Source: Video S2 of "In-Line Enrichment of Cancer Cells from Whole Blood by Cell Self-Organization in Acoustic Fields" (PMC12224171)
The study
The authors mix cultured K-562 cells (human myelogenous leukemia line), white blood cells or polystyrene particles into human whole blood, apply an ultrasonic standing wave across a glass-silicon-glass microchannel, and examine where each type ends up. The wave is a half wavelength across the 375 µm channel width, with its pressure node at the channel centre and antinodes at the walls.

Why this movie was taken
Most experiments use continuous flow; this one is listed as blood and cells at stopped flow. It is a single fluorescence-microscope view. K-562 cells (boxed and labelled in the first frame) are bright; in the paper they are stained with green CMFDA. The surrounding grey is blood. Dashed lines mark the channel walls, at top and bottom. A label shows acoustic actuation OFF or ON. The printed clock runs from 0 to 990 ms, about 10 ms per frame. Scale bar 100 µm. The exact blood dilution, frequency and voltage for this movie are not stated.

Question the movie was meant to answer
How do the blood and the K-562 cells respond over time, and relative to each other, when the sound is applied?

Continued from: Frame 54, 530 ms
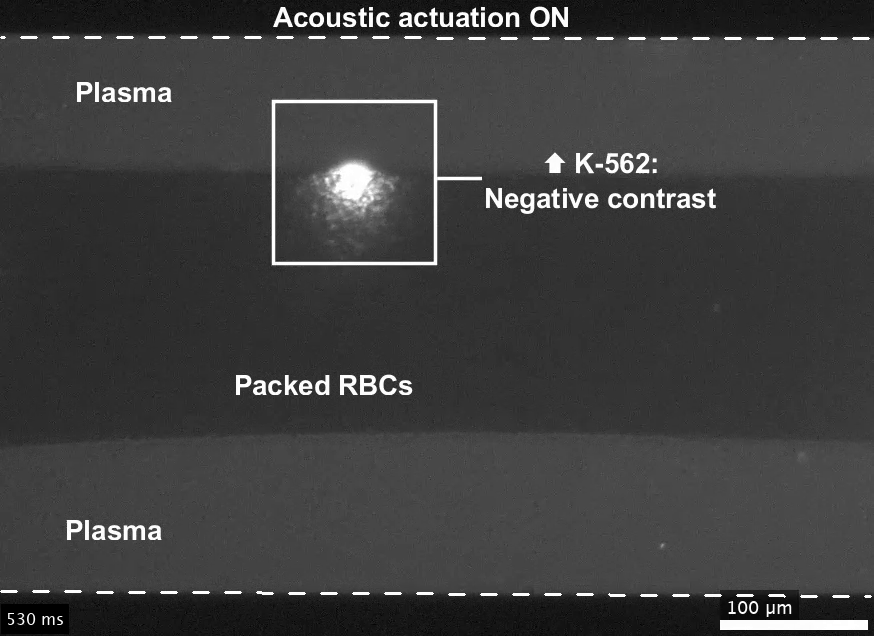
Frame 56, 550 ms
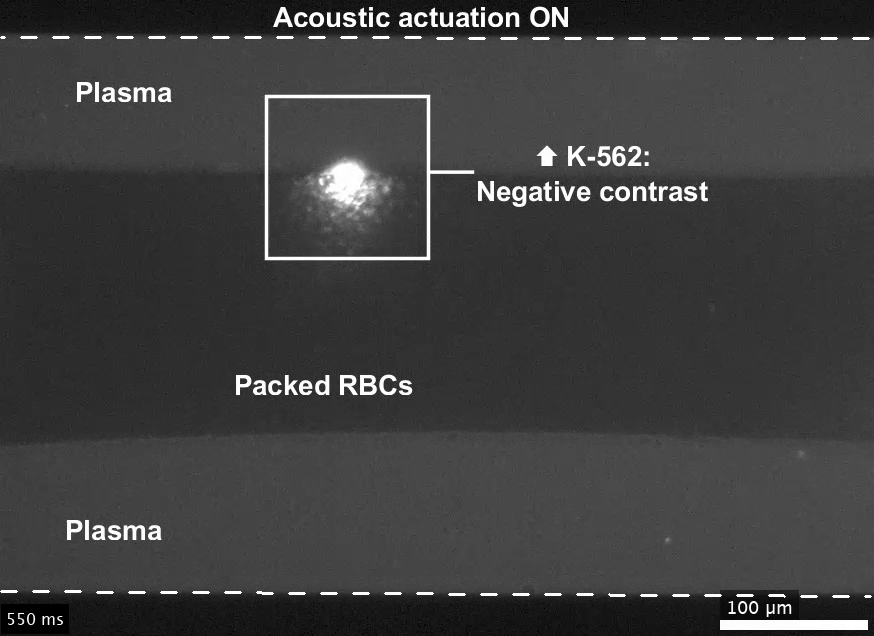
The boxed K-562 cell keeps edging out of the packed red cells, but only slightly in these 20 ms. Its glow shifts roughly 1–3 µm toward the nearer wall, while the core edge beside it recedes by about 1 µm at most, so the smooth dome now stands perhaps 7–10 µm into plasma. The mottled tail remains on the red-cell side, so the cell is probably still partly embedded. The step is too small to show whether plasma is already pushing back on the exposed side.

The core has essentially stopped compacting, leaving little plasma expulsion to carry the cell. A faint particle inside the core moves only lengthwise, about 3 µm, in the same direction as the K-562 cell. The core therefore seems to drift as a unit, while the K-562 cell alone adds crosswise motion.

In the opposite plasma layer, the speck moves another 4 µm toward the node and about 3 µm lengthwise against the core's drift. This supports circulation in plasma, although a positive-contrast response could explain its inward part.

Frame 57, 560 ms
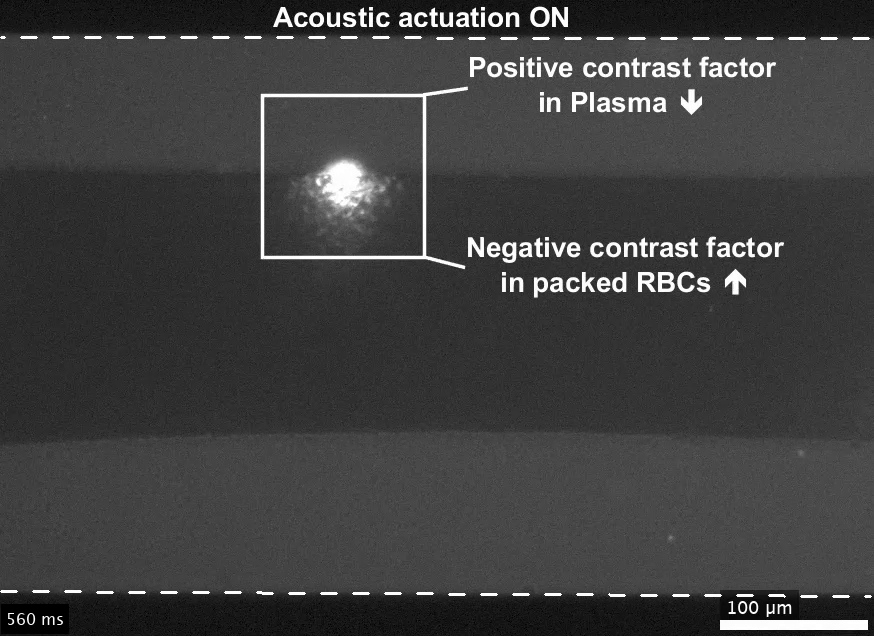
The boxed K-562 cell stays straddling the edge of the packed red cells, with no measurable crosswise step in these 10 ms. At its recent speed of about 0.1 mm/s it would have moved only about 1 µm, so this does not yet show that it has stopped. Its dome still stands in plasma and its mottled tail still lies among red cells, while it drifts about 2 µm along the channel.

The authors' new label interprets this position as a balance: positive contrast in plasma, negative in packed red cells. The contrast depends on the cell's density and compressibility relative to its surroundings, so the same cell could be pushed toward the interface from both sides. In other acoustic work, K562 cells migrated to a zero-contrast position in a graded medium and were driven to the walls by a denser, stiffer one [PMC7615610]. The outward half is supported here by the cell's earlier movement; the inward half is untested, because no return from plasma has been seen. A slow exit, or red cells clinging to it, remains possible. A lasting halt at the edge would favour the balance.

The core edges hold, and the speck continues about 2 µm toward the node.

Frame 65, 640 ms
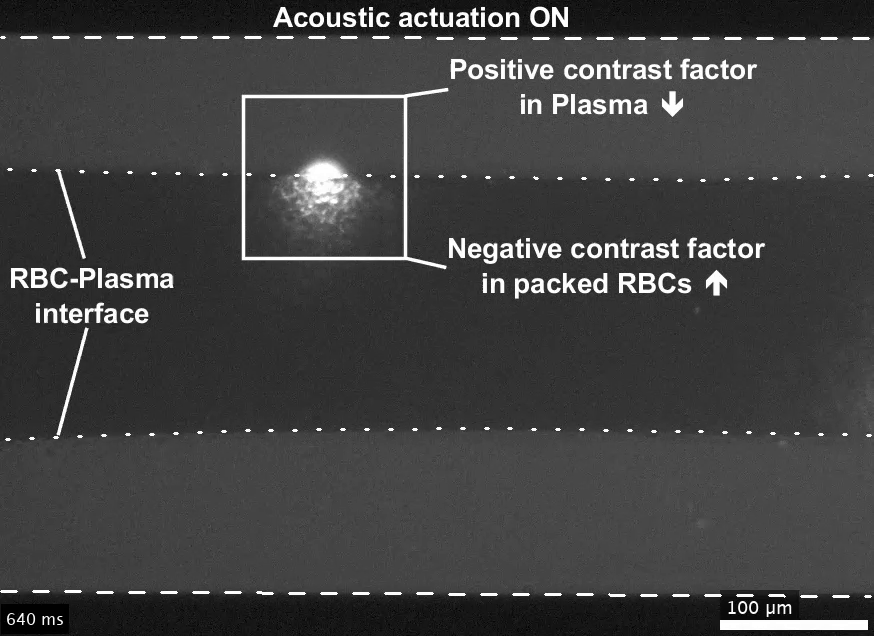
The boxed K-562 cell has almost stopped moving outward and now rides along the edge of the packed red cells. Its dome advances at most 1–2 µm toward the wall in 80 ms, when its speed around 500 ms would have carried it about 8 µm. It still drifts about 14 µm lengthwise, and a particle inside the core drifts about 10 µm the same way, so it is not stuck to the glass. This near-halt favours a balance of opposing acoustic forces, although red cells gripping its buried side could also hold it.

The dome sharpens above the newly marked interface, mainly because the core edge beside it recedes another 1–2 µm. The core narrows to about 45% of the channel width, so compaction was not quite over.

The opposite plasma layer circulates instead of drifting as one. The speck moves about 20 µm against the core's drift and 9 µm toward the node, blurring as it probably changes depth. A sharp particle close to the core goes the other way, 13 µm along with the core's drift and 6 µm toward its edge, while a faint, blurred one between them moves about 17 µm outward. Inward and outward paths at different focus fit a flow turning through the depth. A diffuse glow entering within the core is probably another K-562 cell.

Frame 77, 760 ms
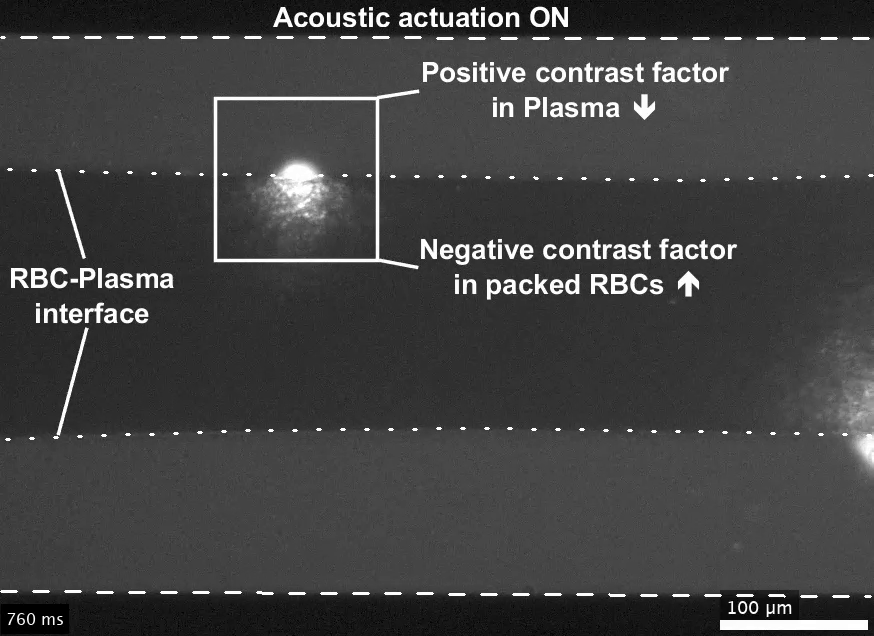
The boxed K-562 cell has settled at the boundary of the packed red cells, held crosswise while it drifts about 18 µm lengthwise. Over 120 ms its dome shows no further outward advance; it shifts 1–2 µm toward the node while the core edge retreats by about 1 µm, so it seems to follow the edge. That is too little to tell a push back from plasma from red cells drawing it in. A particle in the core drifts roughly 16 µm the same way. This lasting halt favours balanced acoustic forces, though red-cell grip remains possible.

Another K-562 cell now appears at the opposite boundary. I placed it within the core earlier, but its bright cap lies on the plasma side and only its mottled glow among the red cells. Two cells at mirrored edges fit outward displacement on both sides of the node better than a one-sided flow, although this cell's approach was unseen.

In that plasma layer, a small particle leaves the core edge and travels about 70 µm outward, passing the speck, which probably keeps drifting lengthwise the opposite way. The particle was sharp at the core edge, blurs as it crosses and sharpens again toward the wall. Circulation, perhaps acoustic streaming at different depths, explains these paths best.

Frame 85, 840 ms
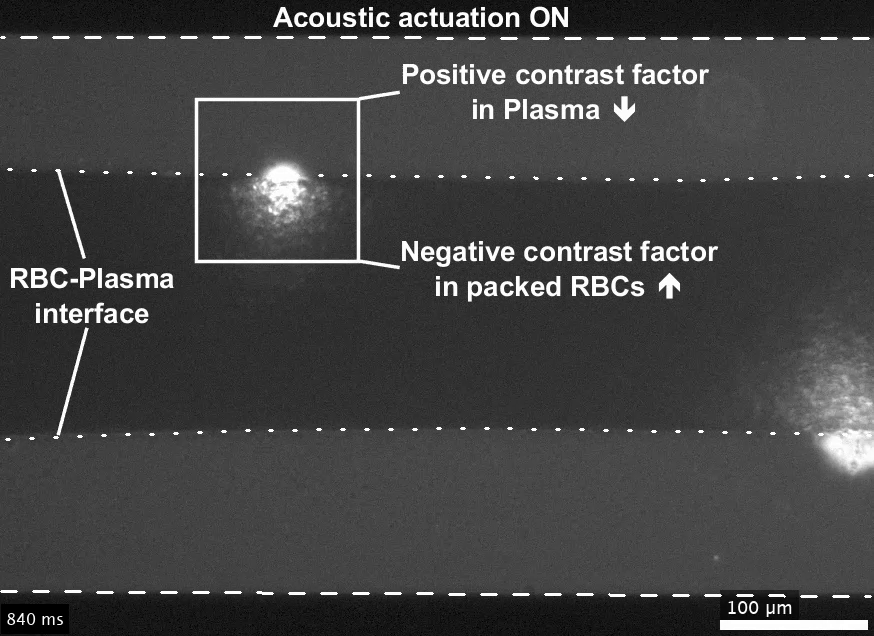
The packed red cells and plasma now hold a steady arrangement, with the boxed K-562 cell kept at their boundary. Over 80 ms it drifts about 10 µm lengthwise but shows no clear crosswise step, and neither core edge moves measurably. The glow on its red-cell side becomes brighter and more compact, perhaps because a few red cells slide aside or the cell shifts in depth. Continued capture fits balanced acoustic forces, though adhesion to red cells remains possible.

The K-562 cell at the opposite boundary comes further into view, its bright cap reaching roughly 25–30 µm into plasma. That is larger than one typical cell, so a small cluster is plausible, though glare could enlarge it. It advances lengthwise by about 20 µm, roughly twice as far as the boxed cell, so the two boundaries do not drift as one unit.

In that plasma layer, the small particle moves another 8 µm outward, then levels off about 25 µm from the wall, near where the speck stalled. That repeat fits circulation turning near the wall.

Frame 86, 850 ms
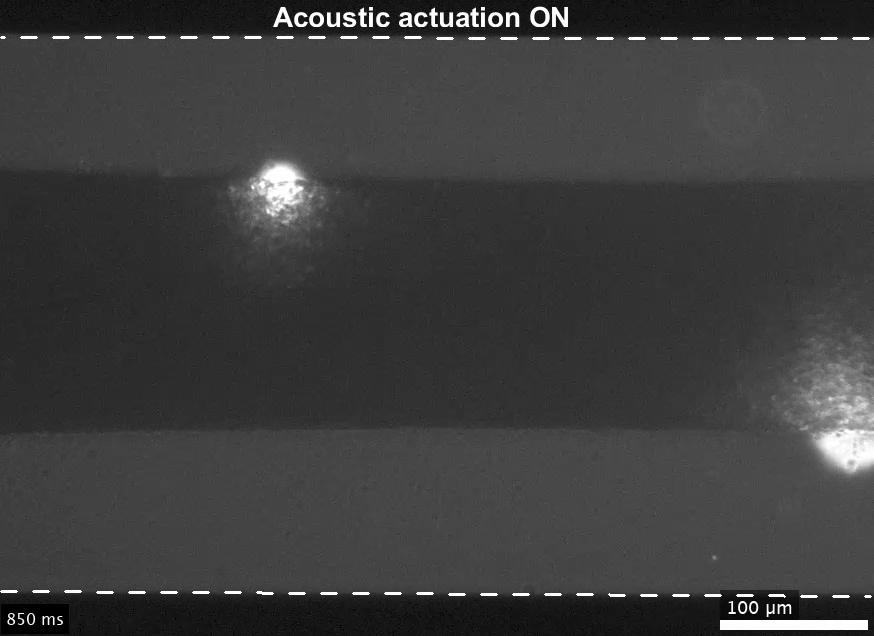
The packed red cells and plasma stay in their steady arrangement, with both K-562 cells still held at opposite boundaries. In 10 ms the cell boxed earlier shows no measurable crosswise step, and the core remains about 45% of the channel width. This agrees with balanced acoustic forces but is too brief to rule out red-cell grip.

With the overlays gone, the core edge runs almost straight past the first K-562 cell. Its cap stands about 10 µm into plasma, while its scattered glow reaches some 70 µm into the red cells. The boundary therefore shows no obvious large-scale distortion around the cell.

The K-562 cell or small cluster at the other boundary drifts about 2–3 µm lengthwise. Near the tip of its bright cap lies a dark, ring-like spot about 7 µm across, the size of a red cell, and it seems to travel along. It could be a red cell clinging to the K-562 cell or merely lying over its glow. If it clings, some red cells stay with the K-562 cell on the plasma side, but one spot does not show that adhesion holds it at the edge.

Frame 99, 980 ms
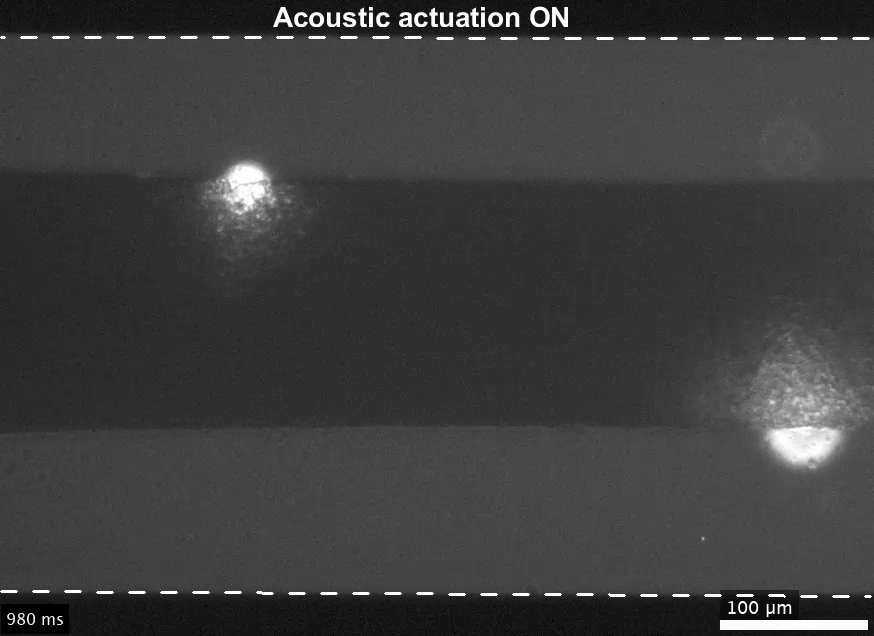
The blood has reached a nearly steady layered state, with K-562 cells held at both edges of the packed red cells. Over 130 ms the first drifts about 24 µm lengthwise and the other 32 µm, yet neither escapes into plasma or re-enters the core, which stays near 45% of the channel width. The second one's cap slips roughly 3 µm toward the node while the core edge on its side moves 1–2 µm. That is a weak hint, not proof, of an inward push from plasma.

The red-cell-sized dark spot stays near the cap's tip while fading, but it lags about 5 µm behind the cap as they drift. It is therefore not fixed rigidly to the K-562 cell; a red cell sliding or rolling over it, or drifting past in a different layer, fits better than firm adhesion.

This cap, now fully in view, is about 50 µm wide. An out-of-focus particle in the plasma beside the first cell spreads to a disc over 40 µm wide, so a single K-562 cell away from the focal plane could look this large, as could a cluster or glare.

Beyond the second cap, the small particle turns back about 13 µm toward the node. The out-of-focus particle moves about 38 µm against the core's drift and 25 µm inward. Circulation at different depths probably contributes, though positive contrast could aid both inward movements.

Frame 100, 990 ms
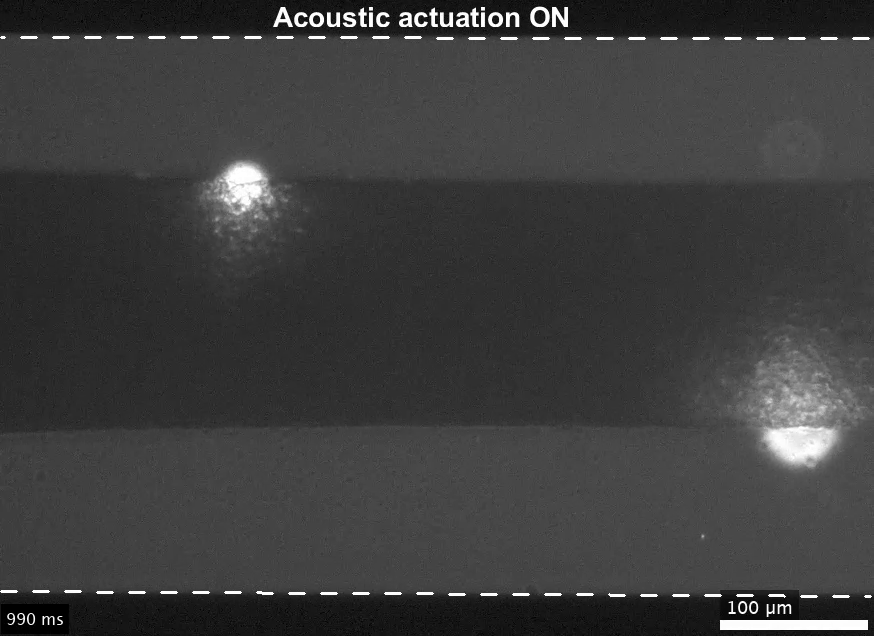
The layered blood does not visibly change in this last 10 ms: the packed red cells keep their width, and the K-562 cells stay at opposite edges, drifting only about 2–3 µm lengthwise with no clear crosswise step. The dark spot is still near the tip of the second cap. The out-of-focus particle moves about 2–3 µm the other way and the small particle 1–2 µm toward the node, so plasma is probably still circulating past a core that has almost stopped compacting.

Over the whole movie, K-562 cells first moved toward the node. After red cells packed there, the boxed cell reversed and has stayed at the core boundary for roughly 350 ms. This favours a contrast that depends on surroundings: positive in plasma, negative among dense, stiff red cells. In other work, red cells have a higher effective acoustic impedance than mononuclear blood cells [PMC11021555], as this reading requires of red cells relative to K-562 cells. The outward half is well supported for that cell. The inward half has only a hint: since about 640 ms the boxed cell has moved back 2–3 µm with the retreating core edge, as either a push from plasma or a grip by red cells would produce.

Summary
A half-wave sound field sorts particles by density and compressibility relative to their surroundings. With the sound off (0–130 ms), red cells fill the channel and K-562 cells hold their crosswise positions. By 150 ms, two K-562 cells are moving toward the midline node from opposite sides, the boxed one at about 2.5 mm/s. By 180 ms it has slowed sharply, probably because converging red cells raise resistance. Plasma-rich margins widen by 210 ms, and by 250 ms red cells form a distinct core, with the boxed cell about 45 µm short of the node.

As the core compacts further, the boxed cell reverses. From about 310 to 530 ms it moves outward at 0.1–0.2 mm/s, slowing as it reaches the core edge near 480 ms and bulging into plasma by 530 ms. From about 640 to 990 ms it stays straddling that edge while drifting lengthwise, following the edge 2–3 µm back toward the node. The core settles near 45% of the channel width, and another K-562 cell or small cluster sits at the opposite edge.

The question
The movie answers partly. The blood's response is clear: red cells pack toward the node and expel plasma toward the walls within about 100 ms (150–250 ms), then tighten slowly. The relative motion is clear for one K-562 cell: inward at 150 ms, stalled at 250 ms, outward against red cells at 340–480 ms, and held at the edge at 640–990 ms. Its contrast therefore probably changes from positive to negative as red cells pack around it. Other work agrees that contrast is relative: K562 cells settle at a zero-contrast position in a graded medium [PMC7615610], and red cells have a higher effective impedance than mononuclear blood cells [PMC11021555]. The second edge position agrees, but its approach was unseen. In the study's flow movie, labelled monocytes also stream along both edges of the packed red cells. The inward push from plasma is not established: the slight return with the retreating edge could equally come from red-cell grip.

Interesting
1. The core reaches about 45% of the channel width. If the blood was undiluted (40–45% red cells), nearly all plasma would have left, requiring strong red-cell deformation. Low confidence: dilution and depth distribution are unknown. Measure hematocrit, image in depth, and compare with rigidified red cells.

2. A ring-like dark spot about 7 µm across, red-cell sized, drifts with the second K-562 cap from 850 to 990 ms but lags about 5 µm behind it. A red cell may be sliding over the K-562 cell instead of being firmly attached, which would argue against strong adhesion. Low confidence: it may simply overlie the glow, and the roughly 50 µm cap may be a cluster, glare or one cell out of focus. Label red-cell membranes and K-562 nuclei, then switch the sound off and see whether they part.

3. Two plasma particles blur while moving outward, sharpen as they turn near the wall, and come back inward (340–990 ms), while the core stays compact. Plasma probably circulates through the channel's depth while the packed red cells resist it. Streaming is suppressed in other work where acoustic impedance is graded [PMC7615610]. Moderate confidence for circulation, low for that resistance. Track submicrometre tracers at several depths, in both layers and at different hematocrits.

